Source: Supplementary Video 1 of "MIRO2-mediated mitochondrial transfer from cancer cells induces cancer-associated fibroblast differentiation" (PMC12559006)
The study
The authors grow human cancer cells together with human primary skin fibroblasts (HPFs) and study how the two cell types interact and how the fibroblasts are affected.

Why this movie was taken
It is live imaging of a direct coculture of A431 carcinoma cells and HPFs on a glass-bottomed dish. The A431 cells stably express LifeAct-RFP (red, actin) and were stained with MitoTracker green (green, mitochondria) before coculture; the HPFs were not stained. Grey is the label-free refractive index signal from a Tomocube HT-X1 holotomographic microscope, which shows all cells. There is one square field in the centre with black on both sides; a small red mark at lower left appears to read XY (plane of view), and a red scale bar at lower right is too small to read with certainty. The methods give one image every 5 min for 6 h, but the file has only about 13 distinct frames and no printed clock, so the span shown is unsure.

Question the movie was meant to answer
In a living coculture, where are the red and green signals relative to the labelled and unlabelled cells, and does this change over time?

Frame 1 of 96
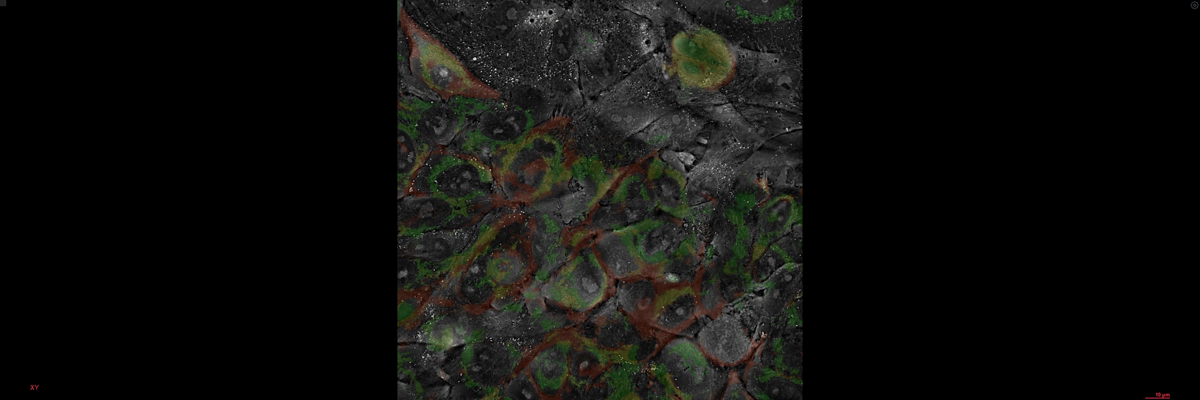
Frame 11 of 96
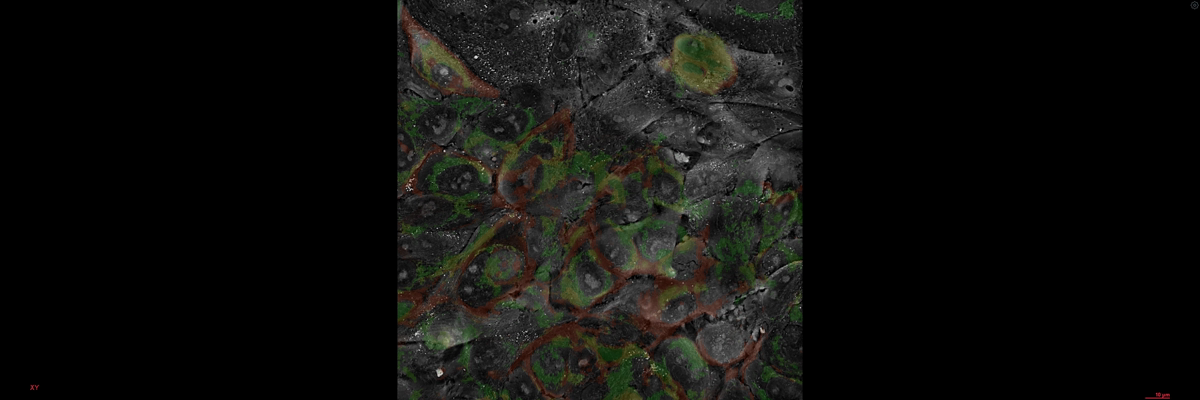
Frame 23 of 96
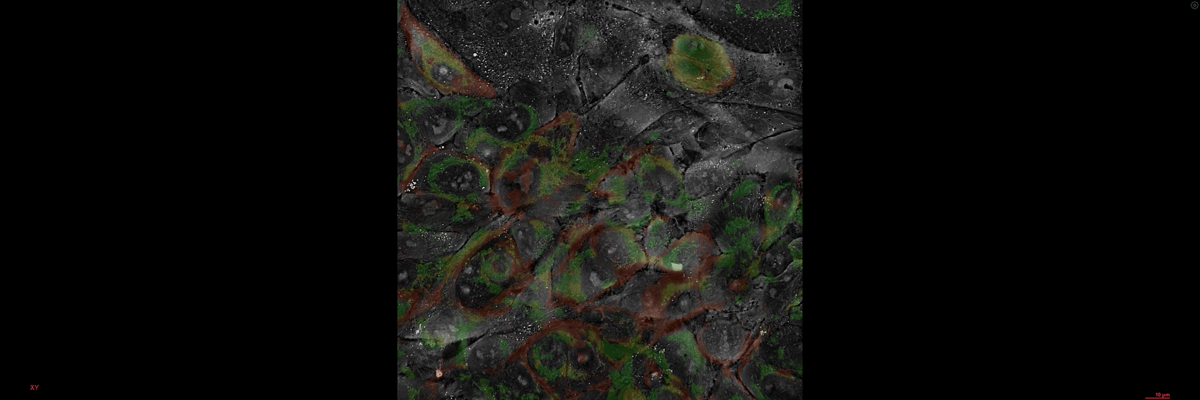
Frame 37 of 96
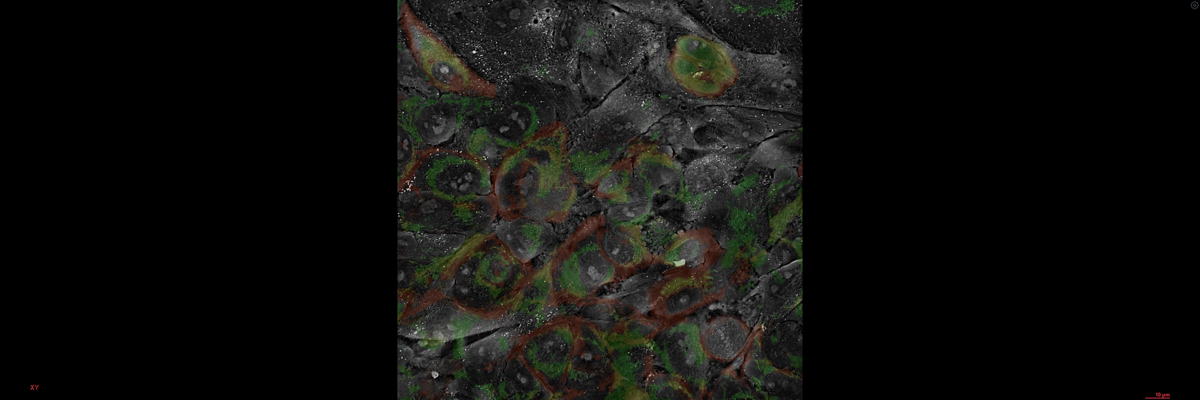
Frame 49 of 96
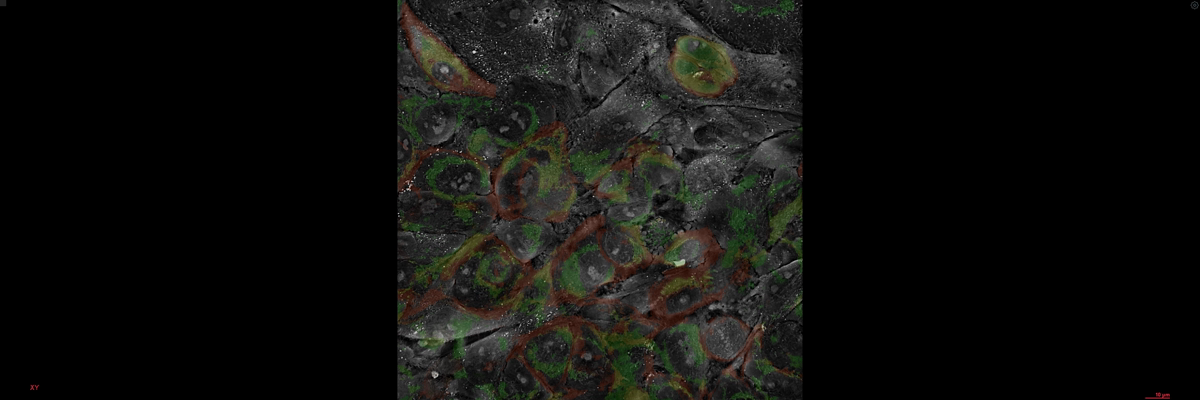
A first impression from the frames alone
LifeAct-free MitoTracker grains increase in fibroblasts, then scatter. Seen: a few specks beside one fibroblast nucleus at frame 1 become more extensive by frame 23. New clusters appear in further fibroblast areas by frame 37. By frames 76-90 the grains are looser and thread-like, with no LifeAct accompanying them. Established: only A431 cells were loaded with MitoTracker, and mitochondria can pass between cells, but dye alone can also leak and restain a recipient. Inference: the rise followed by dispersal fits carcinoma mitochondria entering fibroblasts and spreading along their cytoskeleton. Which route they took is not visible, as no bridge or crossing organelle is resolved.

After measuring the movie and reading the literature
Cancer-cell dye appears in two neighbouring fibroblasts
Over what is probably about 35 minutes, green mitochondrial dye loaded only into cancer cells increased or newly appeared in two of seven neighbouring fibroblast areas, but it clearly spread out in only one of three patches, and the movie cannot tell whether mitochondria, dye alone or a shift in imaging depth is responsible.

The tests that would show mitochondria entering these fibroblasts (a genetic donor tag, z-stacks, a fibroblast marker, a live dye-leak control) are not in the file. What follows concerns where green dye is seen, in one plane of one field.

Only the carcinoma cells were loaded with MitoTracker green. The first reader saw green grains increase in unlabelled fibroblasts and then scatter. The file holds eight distinct images, about 35 min at the stated step. With each cell followed to remove drift, green clearly rises or appears in two of seven fibroblast areas. Three stay near zero, one cannot be tracked well, and one loses green as a carcinoma cell moves in. Carcinoma regions counted the same way differ by less than 10% between first and last image, although one dips 23% midway, so overall brightness is not the cause.

The scatter is weaker than described. Of three clusters, one grows and widens (48 to about 165 pixels, radius 6.9 to 15.1). The other two appear at frame 37, break into smaller pieces and fade without widening. In the first fibroblast as a whole the rise comes in steps, and the grains draw closer together after frame 37.

The carrier is open. The paper's Fig. 1g shows this carcinoma body with arrows on grains in the fibroblast beside it, read as mitochondrial transfer, and the text says the video confirms nanotube delivery. I see no bridge and no crossing, and new clusters are centred at least 22 pixels from earlier green. Three of the five new blobs share one onset interval across both fibroblasts, as a change of depth would produce, though image texture shows no break. Dye alone can reach neighbouring cells within half an hour (PMC13030966; also PMC10917768), and the fibroblasts' dye histogram is one continuous peak.

In favour of real donation in this system, the paper reports negative conditioned medium and transwell controls, carcinoma mtDNA variants, tagged mitochondria and dependence on MIRO2. These do not identify the grains in this movie. I put donated organelles as their main source at about 0.4, and entry followed by spreading along the cytoskeleton at about 0.1.

The nearest known result is the source paper itself. What is added is the counting, the drift correction and the finding that spreading is not general. It is a modest check on a published illustration rather than a new result.

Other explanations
1. Dye alone passing to fibroblast mitochondria. For: MitoTracker Green reached neurons from astrocytes within about 30 min while a genetic tag did not (PMC13030966) and passed from red blood cells (PMC10917768); the source concedes weak background possibly from leakage; one continuous cytometry peak. Against: conditioned-medium control negative, patchy label. Contact-dependent dye passage is not excluded by that control. About 0.3 as main cause.

2. Pre-existing grains moving into the plane or above the display cut-off. For: one plane; green looks thresholded; 3 of 5 new blobs appear in one interval (frames 23 to 37) in both areas, none in the next three intervals and two small ones (8, 10 px) in the last; A then stays near flat. Against: image correlation is unremarkable there (0.75; range 0.70-0.80) and texture shows no break, but neither measures the depth of the fluorescence. About 0.25 as main cause; about 0.4 for the two sudden clusters.

3. Grains moving within a fibroblast. A left loses 49 px as A right gains about 82-86, so it could supply part, not all, of the late gain.

4. Gain or bleaching: not supported by A431 controls. 5. Fixed-box drift: real, corrected.

6. A431 cells lacking LifeAct: many island cells are green without red, so no red does not prove a fibroblast; identity here is by shape only. Below 0.1 for A and B.

7. Bright granules or autofluorescence: green pixels are no brighter in RI than their close surround; no support, though no spectral control exists.

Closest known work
Nearest: PMC12559006 (source, opened at passages and figures): same movie, same grains in B, same reading in Fig. 1g. Left as new: only counts in 7 fibroblast areas, the drift correction, fibroblast A, and that spreading holds in 1 of 3 clusters.
PMC13030966 (opened at matched passages): MitoTracker dyes including Green label recipients within minutes without the donor's tagged mitochondria; same time scale, astrocytes to neurons.
PMC10917768 (opened at matched passages): MitoTracker Green passes from red blood cells to recipients; no fibroblasts.
PMC12591325 (opened at matched passages): commentary accepting the source's transfer while warning of MitoTracker false positives.
PMC10400000 and PMC5362504 (search openings only, leads): fibroblast-to-cancer transfer; transferred mitochondria distributed like the recipient's own.

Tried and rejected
Fixed-box counts were replaced after drift was measured. My first draft said no new blobs in the four intervals after frame 37; a check shows none for three, then two small ones. It also called A's growth gradual; a check shows steps. It treated spreading as general; a check finds it in 1 of 3 clusters and a falling radius for whole A. Gain and bleaching, field-wide focus break and overlap with bright granules were tested and not supported. The fading top-right patch is partly drift out of view and was not interpreted. No route could be traced. The distance step in a check failed on an empty box and was rerun in a check.

